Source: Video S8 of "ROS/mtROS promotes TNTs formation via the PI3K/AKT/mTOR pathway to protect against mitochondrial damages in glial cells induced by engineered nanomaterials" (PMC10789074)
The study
The authors expose cultured glial cells (mouse primary cortical astrocytes and human U251 glioma cells) to one of three engineered nanomaterials (cobalt nanoparticles, titanium dioxide nanoparticles or multi-walled carbon nanotubes, MWCNTs). They study toxicity and tunneling nanotubes (TNTs), thin F-actin-rich membrane bridges between cells that are not attached to the substrate.

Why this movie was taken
It is the MWCNT member of a set of four mitochondria movies (untreated control and each nanomaterial). The cells are primary astrocytes from newborn C57BL/6 mice, not genetically modified, in serum-free medium with MWCNTs (dose for this movie not stated; 30 µg/mL was the working dose chosen in U251 cells). Mitochondria are labelled with MitoTracker Red, displayed in yellow-orange. Single panel, high-content screening microscope, one image every 15 min for 24 h. A clock (HH : MM) starts at 00 : 00; it and the scale bar (25 µm) are not visible in the last frame.

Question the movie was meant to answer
During MWCNT exposure, how do the astrocytes and their contacts change over time, and do labelled mitochondria move between cells, and how fast?

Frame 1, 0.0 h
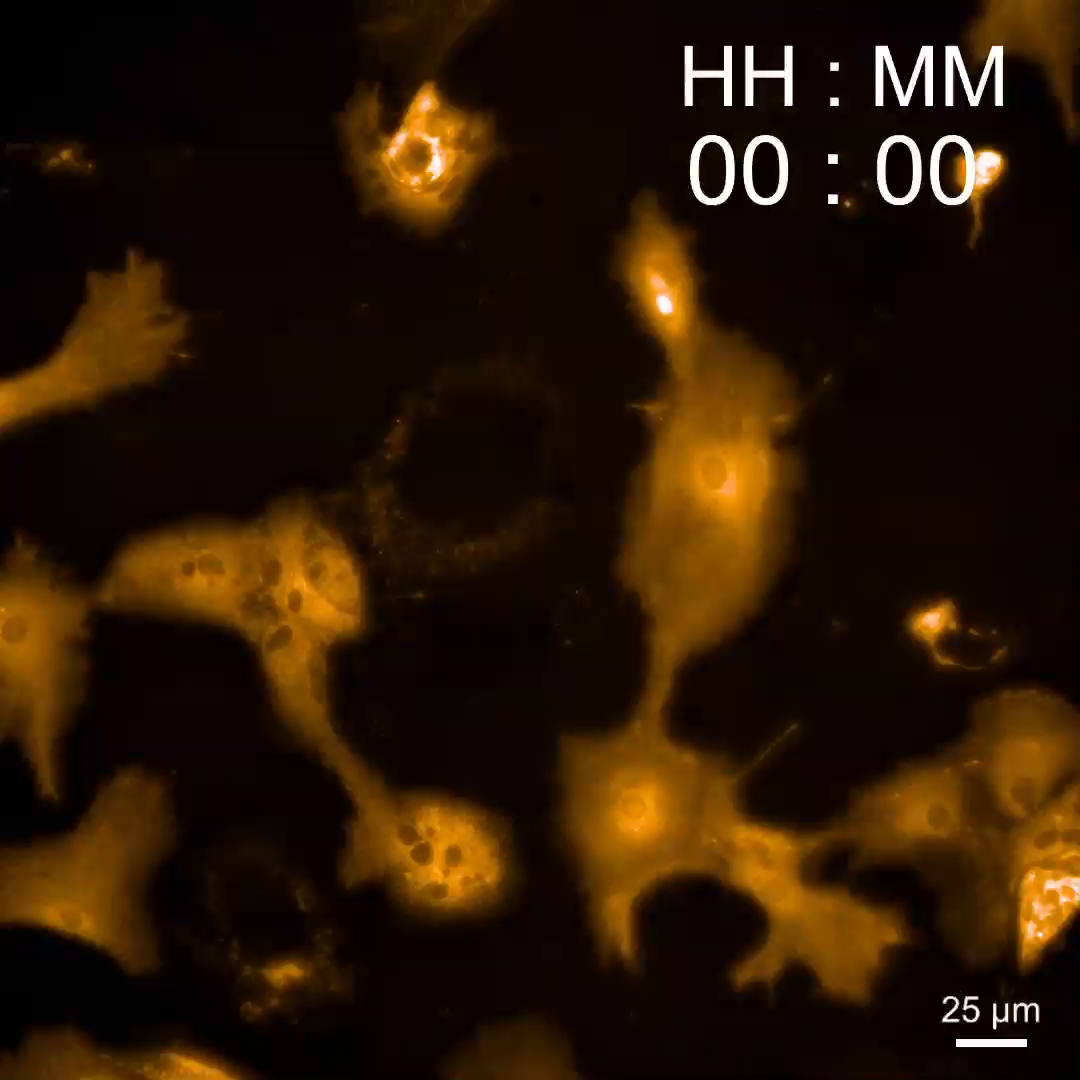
These are primary mouse astrocytes in sparse culture, flattened on the dish and joined by processes. Astrocytes normally communicate through gap junctions and released signals. They can also form tunneling nanotubes, thin actin-based bridges suspended above the substrate that in other work carry organelles, including mitochondria. MitoTracker Red accumulates in mitochondria according to their membrane potential, so the experiment asks whether MWCNT exposure changes the cells and their contacts, and whether labelled mitochondria cross between them.

At the start most cells are spread and still connected. The central astrocyte joins the one below it through a neck roughly 10 µm wide, and another pair shares a long tapering process. Both are too broad to be nanotubes. A fine, straight projection about 25 µm long leaves the lower cell but reaches no visible partner, so it could be a filopodium, a retraction fibre or a nascent nanotube.

MitoTracker signal is mostly diffuse through the cytoplasm, with few resolvable mitochondria. Dye leaking from poorly polarised mitochondria could explain this, but so could overloading or widefield blur. Several cells contain round, dye-free compartments, probably vacuoles, although nanotube-filled ones cannot be identified here. A few small, intensely labelled bodies look like shrunken cells or fragments, so some damage already exists, of unknown cause.

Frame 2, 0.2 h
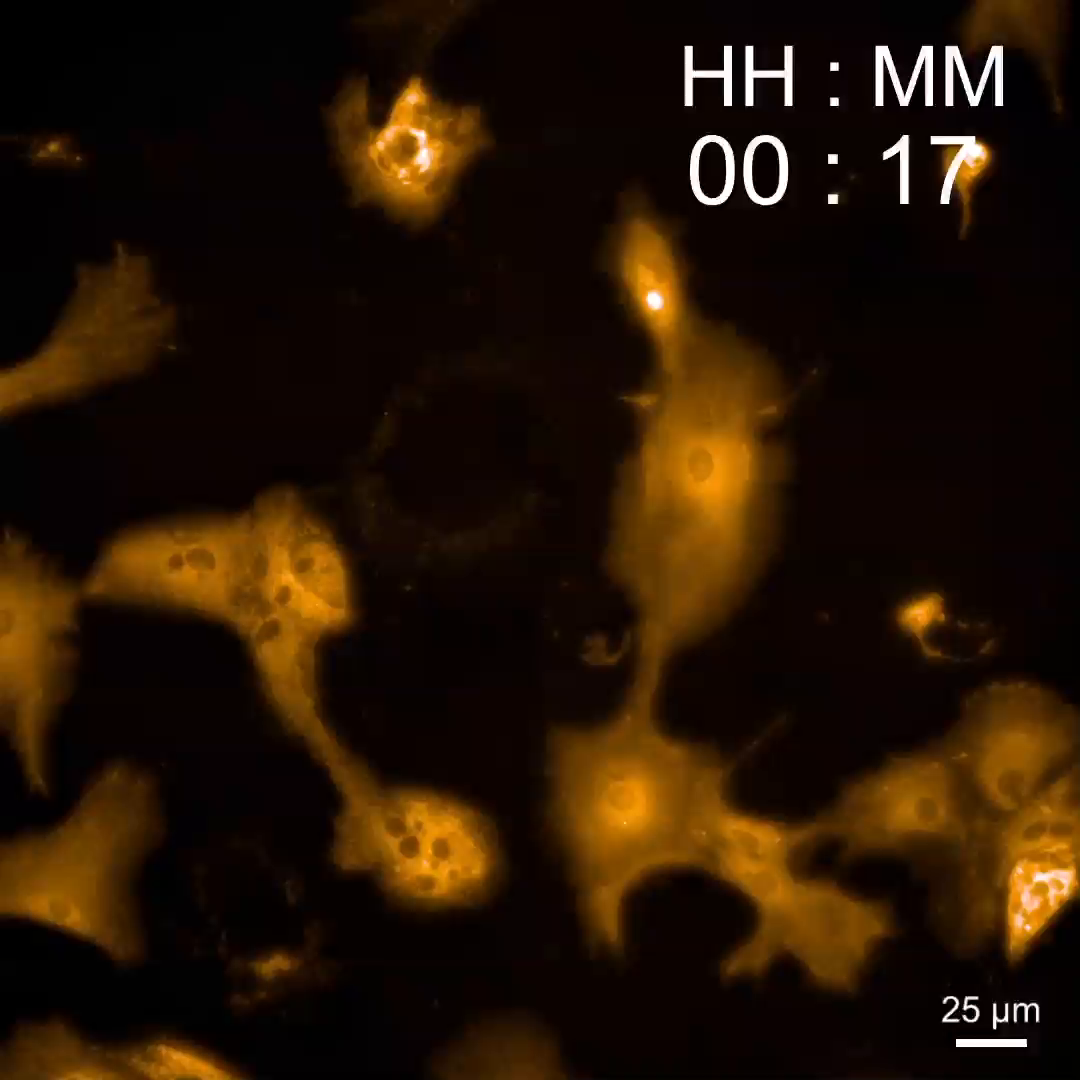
The astrocyte network holds steady over these first 17 minutes: the whole field shifts together by a few micrometres, so this is stage drift rather than migration. The neck between the central astrocyte and the one below it and the long tapering process of the other pair both persist without clear thinning. If MWCNTs are already acting on the cells, they have not yet caused visible retraction or loss of contacts.

The fine projection keeps its length and direction and still meets no partner. Many filopodia extend and retract within minutes, so this stability slightly favours a retraction fibre or another stabilised protrusion; its dimmer signal may only reflect focus.

In the small cell or lobe above the central astrocyte, the intensely labelled body goes from elongated to a single compact spot, perhaps by condensing or turning. A faint hooked fragment has appeared beside the neck. It has probably settled out of the medium as a piece of cell, since nothing was there at the start and its mitochondrial signal is weak; a companion recording of these cells shows that it is rich in membrane dye. MitoTracker remains diffuse, and no labelled mitochondrion can be followed between cells.

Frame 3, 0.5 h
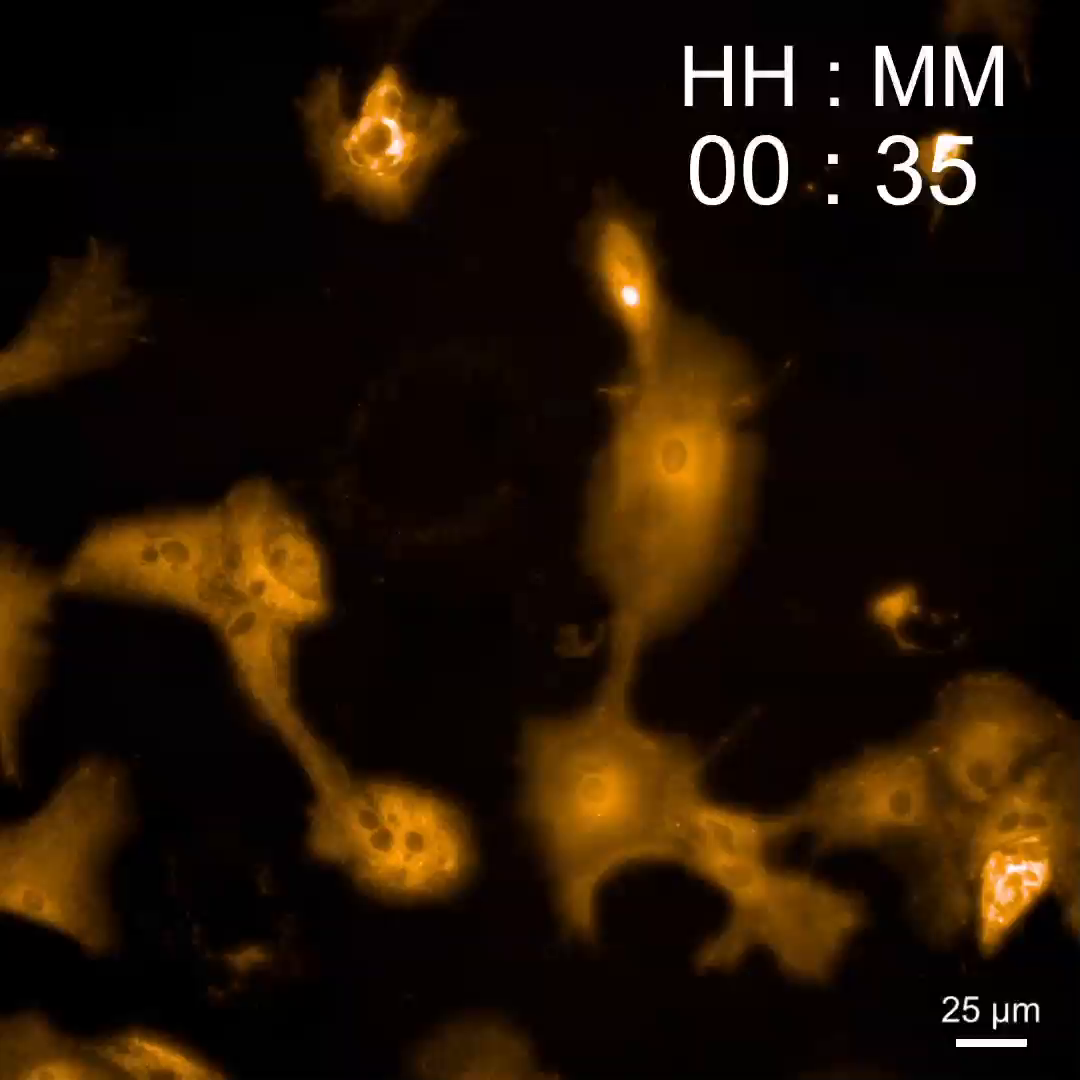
The astrocytes are still essentially static 35 minutes into the recording. The field has shifted together by about 10 µm, which again is drift rather than migration. The neck below the central astrocyte, the long tapering process and the contacts of the lower-right cluster all persist, so any early MWCNT effect remains below what this label and interval can show.

The fine projection keeps its length and still ends freely. Surviving another interval favours a stabilised fibre over an actively searching filopodium, without excluding a nascent nanotube.

In the small cell or lobe above the central astrocyte, the bright body stays compact and in place, so it is not being passed along. In the isolated cell with ringed signal, bright material looks slightly more gathered around its dark compartment, though focus could explain this.

One refinement: the single dye-free oval, about 10 µm across, in the central astrocyte could be its nucleus, so vacuoles are a better guess for cells with several such compartments. No mitochondrial transfer is resolvable.

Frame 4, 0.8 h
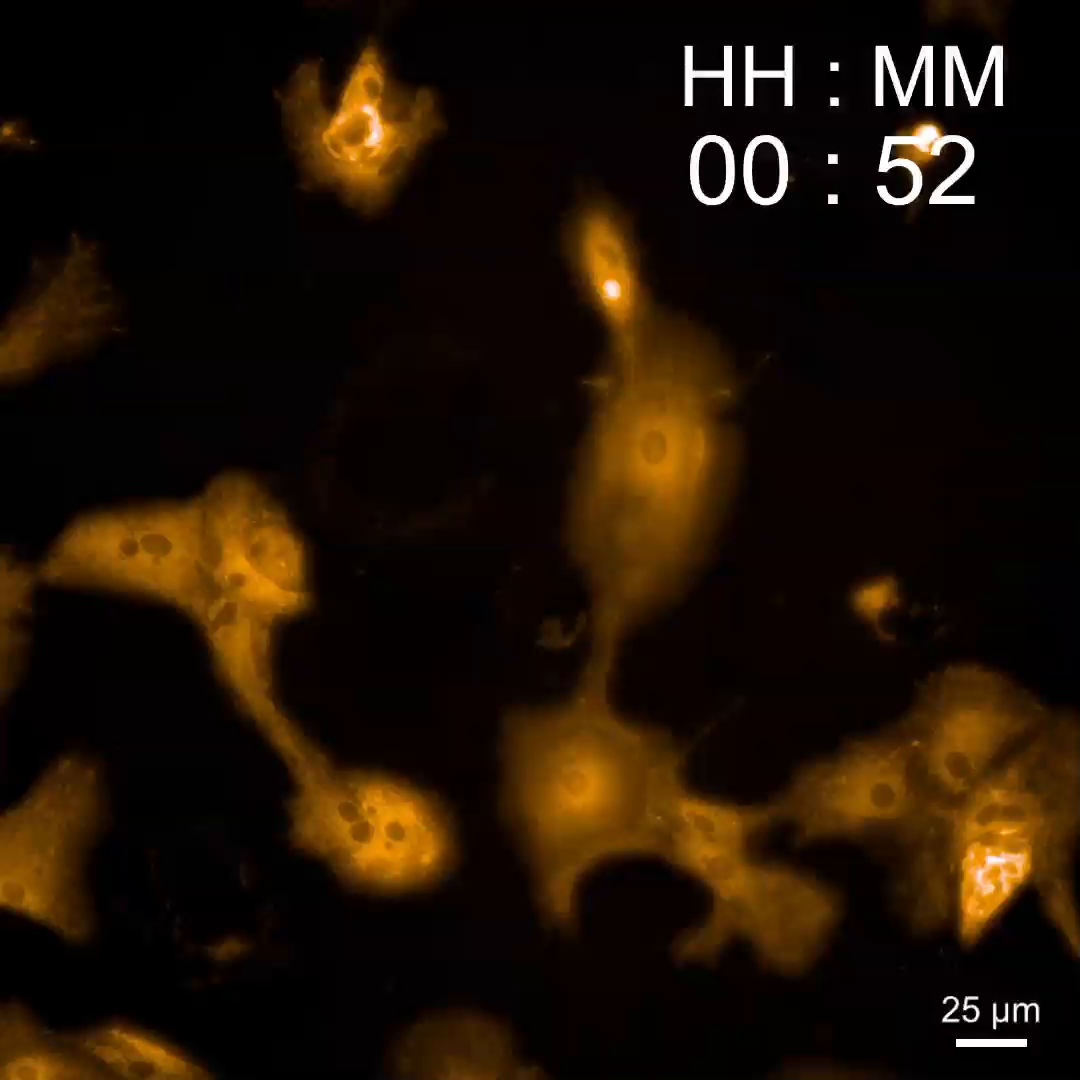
The astrocytes still hold their shapes and contacts at 52 minutes; the roughly 7 µm common displacement is again drift. The neck below the central astrocyte, the long tapering process and the bridge into the lower-right cluster all persist, so MWCNT exposure has not yet visibly broken adhesion or pulled cells apart.

The clearest local change is in the isolated cell with ringed signal. Its bright rim now encloses a more elongated dark compartment, with another visible above it. Vacuoles may be fusing or being remodelled in a stressed cell, but a small focus change could give the same view, and MWCNT uptake cannot be read from this label.

Thin fragments arcing beside the small bright body above the cluster have faded, consistent with debris dispersing or leaving focus. The fine projection remains about 25 µm long, faint and unattached. The compact bright body stays within its small cell or lobe, so no transfer is evident.

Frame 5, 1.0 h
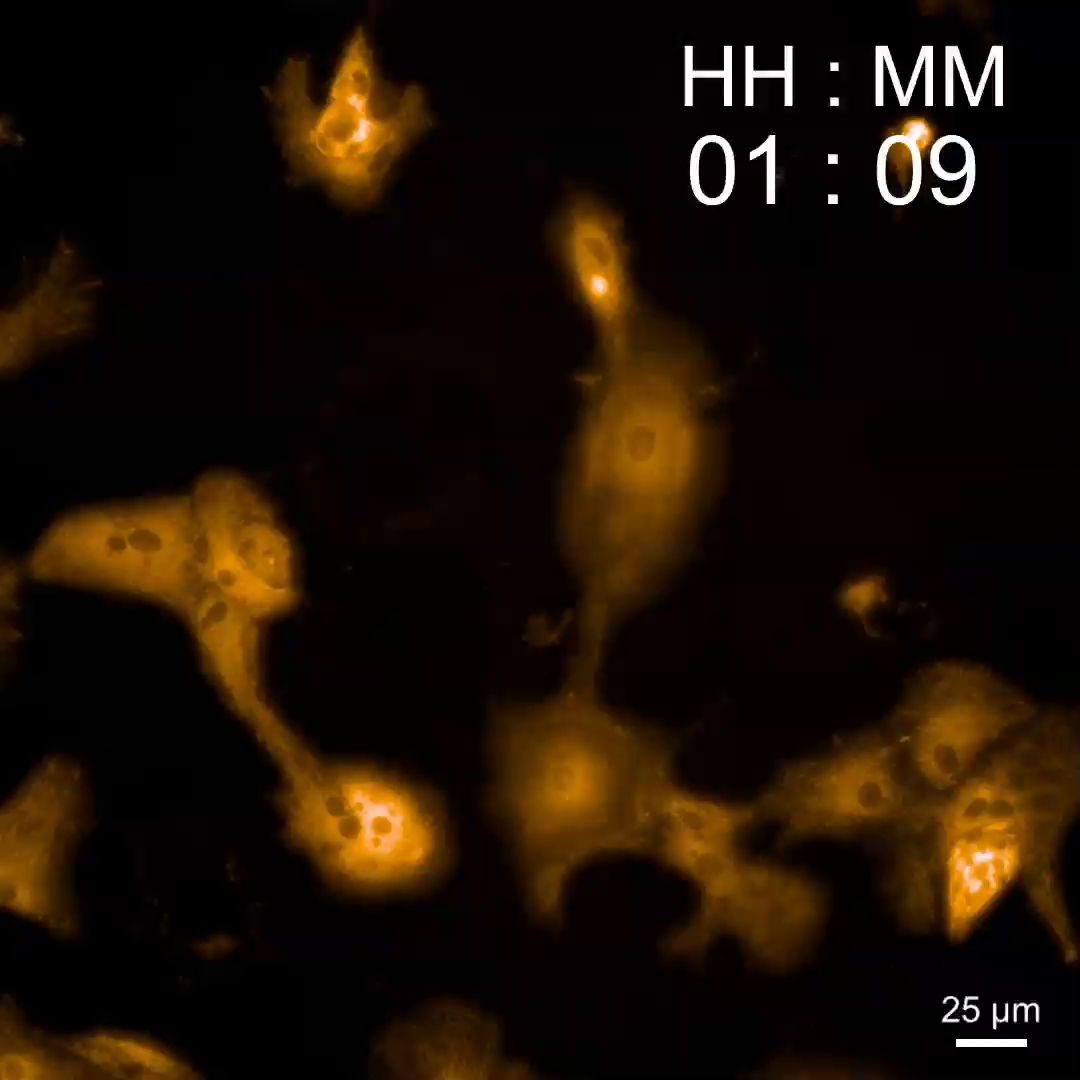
The astrocyte network still holds at 69 minutes, moving together by about 5 µm through drift, while one cell changes internally. In the rounded cell at the lower end of the long tapering process, MitoTracker signal intensifies around the three dark compartments, although its outline barely shrinks. Its mitochondria may be gathering centrally, or the cell body may be thickening before it retracts. A focus shift could also contribute. Because the process shows no matching pulse of signal, delivery of mitochondria from its neighbour is not supported.

In the isolated cell, the ringed compartment looks rounder again and part of its rim dims. This reversal weakens my earlier suggestion of vacuole fusion and favours shape fluctuation or focus. The heavily labelled cell in the lower-right cluster keeps its bright material on one side of two dark ovals, now more distinct.

The fine projection is almost invisible, so whether it persists is uncertain. The neck remains continuous, and no mitochondrial transfer is resolved.

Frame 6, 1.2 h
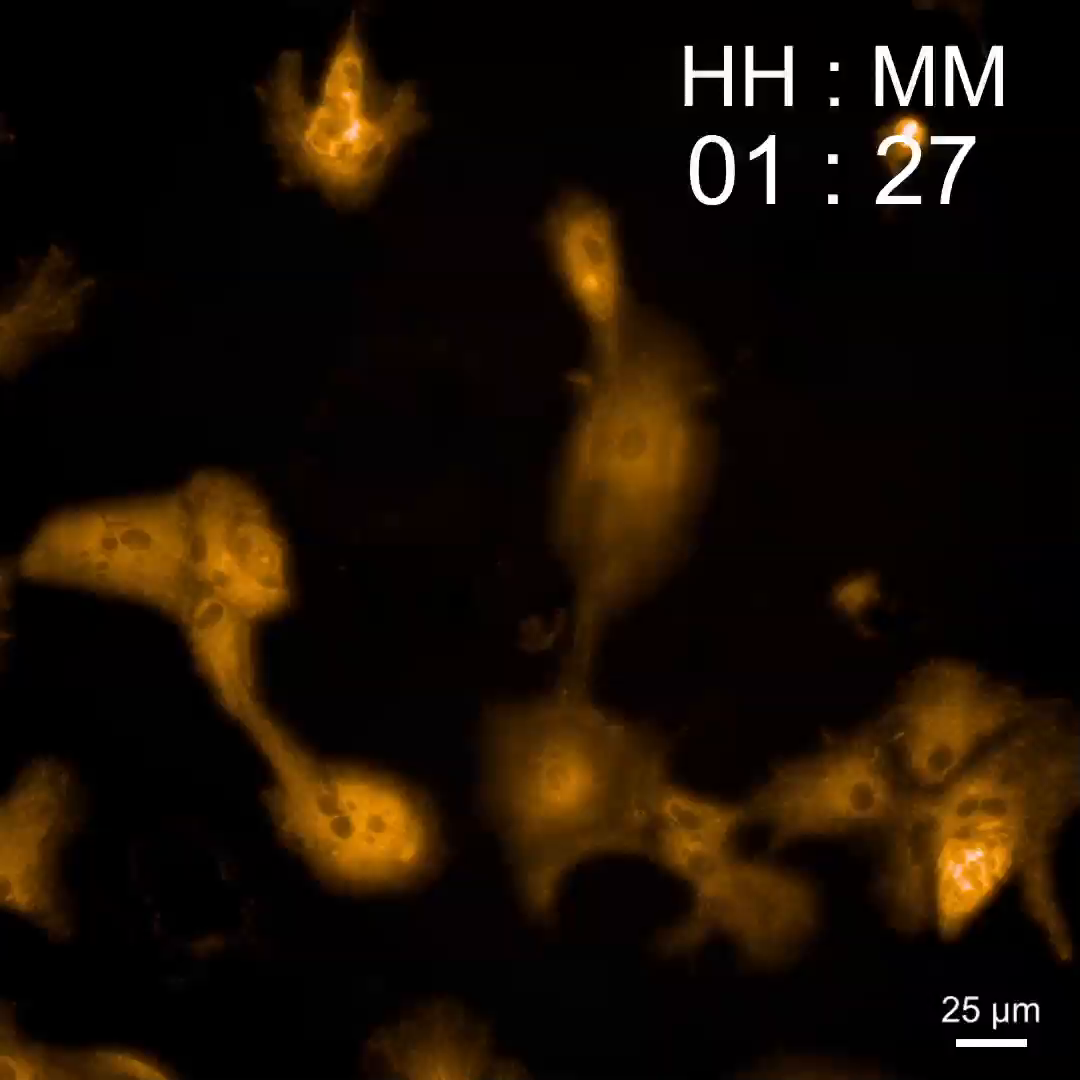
The astrocytes keep their shapes and contacts at 87 minutes, so MWCNT exposure has still not visibly caused retraction. The neck below the central astrocyte, the long tapering process and the bridge to the lower-right cluster all remain continuous, and the common shift of about 3 µm is drift.

In the rounded cell at the end of the tapering process, the MitoTracker brightening has largely reversed while its outline and dark compartments persist. This weakens my suggestion of mitochondria gathering or the cell thickening before retraction. The compact body in the small upper cell also dims in place, with no matching gain in its neighbour, so transfer is not supported. Mitochondrial depolarisation could release dye, but a focus change is at least as likely, since detail in the central astrocyte softens too.

The isolated cell's ringed compartment looks flatter, again without clear progression. A few small dark spots now show beside the two ovals in the cell at the far end of the tapering process's pair, possibly small vacuoles.

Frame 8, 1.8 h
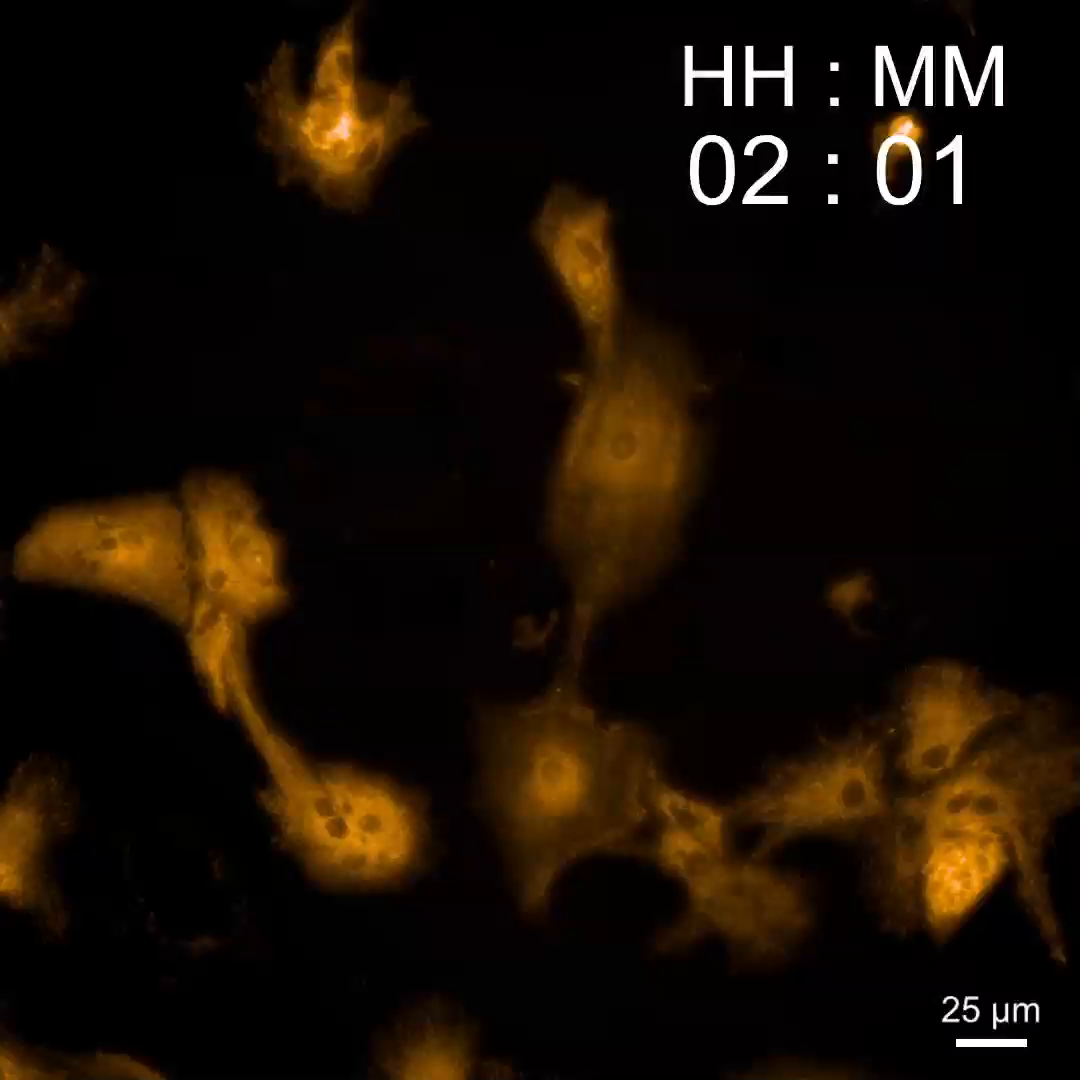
The astrocytes begin small local remodelling while the network holds; the shared shift of about 3 µm is again drift. The small upper cell broadens its free end into a fan pointing away from the central astrocyte, progressively from 87 to 121 minutes. It probably extends an actin-driven lamella, so it still has motile machinery. Its compact bright body fades as more cytoplasmic detail appears, with no matching gain in its neighbour, so flattening or refocusing explains this better than transfer.

In the upper pair beside the long process, a dark line now separates the two cells. Their contact may be loosening, or focus may simply reveal an existing border. The process root resolves into overlapping parts, one ending in a frayed tip, so more than one cell may contribute to it.

The heavily labelled cluster cell loses its brightest patches as the whole field dims, so bleaching or focus competes with depolarisation. The neck persists, perhaps slightly narrower. No mitochondrial crossing is resolved.

